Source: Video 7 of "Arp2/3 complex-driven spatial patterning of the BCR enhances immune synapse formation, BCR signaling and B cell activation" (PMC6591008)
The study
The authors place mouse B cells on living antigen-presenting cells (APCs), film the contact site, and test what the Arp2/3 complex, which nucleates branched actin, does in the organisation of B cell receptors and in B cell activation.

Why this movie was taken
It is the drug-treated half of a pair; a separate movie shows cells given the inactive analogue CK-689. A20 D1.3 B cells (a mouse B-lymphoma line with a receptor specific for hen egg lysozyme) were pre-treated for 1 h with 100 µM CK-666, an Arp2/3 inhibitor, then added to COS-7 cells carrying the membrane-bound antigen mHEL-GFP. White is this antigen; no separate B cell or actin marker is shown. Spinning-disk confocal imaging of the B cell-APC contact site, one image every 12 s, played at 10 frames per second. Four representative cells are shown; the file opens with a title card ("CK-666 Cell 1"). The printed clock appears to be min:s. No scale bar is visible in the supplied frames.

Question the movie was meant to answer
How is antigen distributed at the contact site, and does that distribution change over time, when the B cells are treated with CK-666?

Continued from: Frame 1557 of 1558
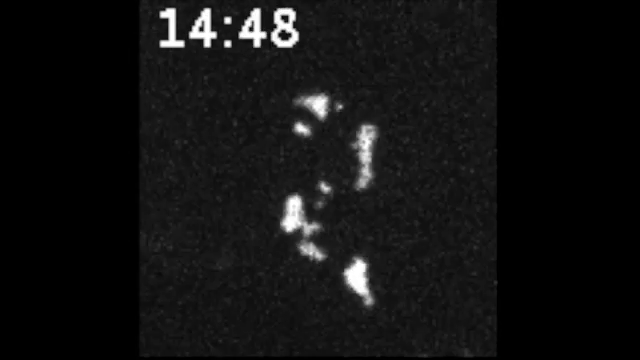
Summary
B cell receptors bind lysozyme that diffuses in the APC membrane and trap it in microclusters; in other work, Arp2/3-dependent actin flow carries these inward to a cSMAC (PMC8318000). Here mHEL-GFP reports the antigen, while receptors and actin are unseen. All four CK-666-treated cells captured antigen. Cell 1 already had about fifteen clusters at 00:00, and from 03:36 gathered more along outlying streaks. Cell 2 doubled its contact radius between 00:00 and 02:36, spread until about 07:00, and built an off-centre aggregate. Cell 3 held only isolated points from about 05:00, then spread between 08:00 and 10:00. Cell 4 went from no clusters at 02:00 to four spanning the whole contact at 02:24, and nine or ten by 04:24. Afterwards clusters mainly grew, joined neighbours or separated again. The antigen's overall spread fell by roughly 12%, 6% and 3% in cells 2, 3 and 4 and rose in cell 1. No cSMAC had formed when the records ended (16:48, 19:48, 19:48, 14:48). Probably local capture and merging persist while common inward transport is weak.

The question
With CK-666, antigen lies in many separate clusters, bars and streaks, around an antigen-poor middle in cells 3 and 4. It does change over time: clusters multiply early, then enlarge and rearrange locally, but they do not converge; at the end the two largest bodies hold only about half to three-fifths of the antigen, against the field's criterion of over 90% in one or two central clusters (PMC8318000). The movie answers this clearly for these four representative cells, in frames 121–373 (cell 1), 497–793 (cell 2), 917–1213 (cell 3) and 1337–1557 (cell 4). The paired CK-689 movie supports a drug effect: antigen in three of four cells closes in by roughly 30–50% and joins into one or two bodies within about 10–15 minutes, while the fourth merges its clusters but stays broad. Limits remain: the cells were chosen as examples, contact age differs, actin flow is unseen here, and very slow centralisation beyond the recordings is possible.

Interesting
1. Cell 1's thin antigen streaks lengthened and persisted for ten minutes or more. Streaks are not unique to the drug: a CK-689 cell had them at 00:00–00:36, but gathered them into clusters by about 01:36. CK-666-treated cells with labelled F-actin keep long, thin protrusions carrying antigen. The inhibited cell may extend protrusions but fail to pull them in. Confidence is moderate, since cells 2–4 lacked long streaks and actin is unlabelled here. Measure protrusion lifetime and retraction with both labels in both drugs, and add a formin inhibitor.

2. Cell 3 waited about three minutes on isolated points before spreading, whereas cell 4 covered its contact within 24 s. Antigen density, receptor signalling or the way the cell lands could set the delay. Confidence is low, because a focus change or late landing would look similar. Film a B cell membrane marker with a calcium reporter, and compare the delay in CK-689 cells.

3. Joined clusters can separate again: cell 2's hooked mass split by 14:24, and cell 3's streak separated and rejoined. Some aggregates may be loosely associated microclusters under local, competing forces. I am moderately sure of the separation, less of its cause. Use faster super-resolution imaging of antigen and receptor, with myosin or dynein inhibited.

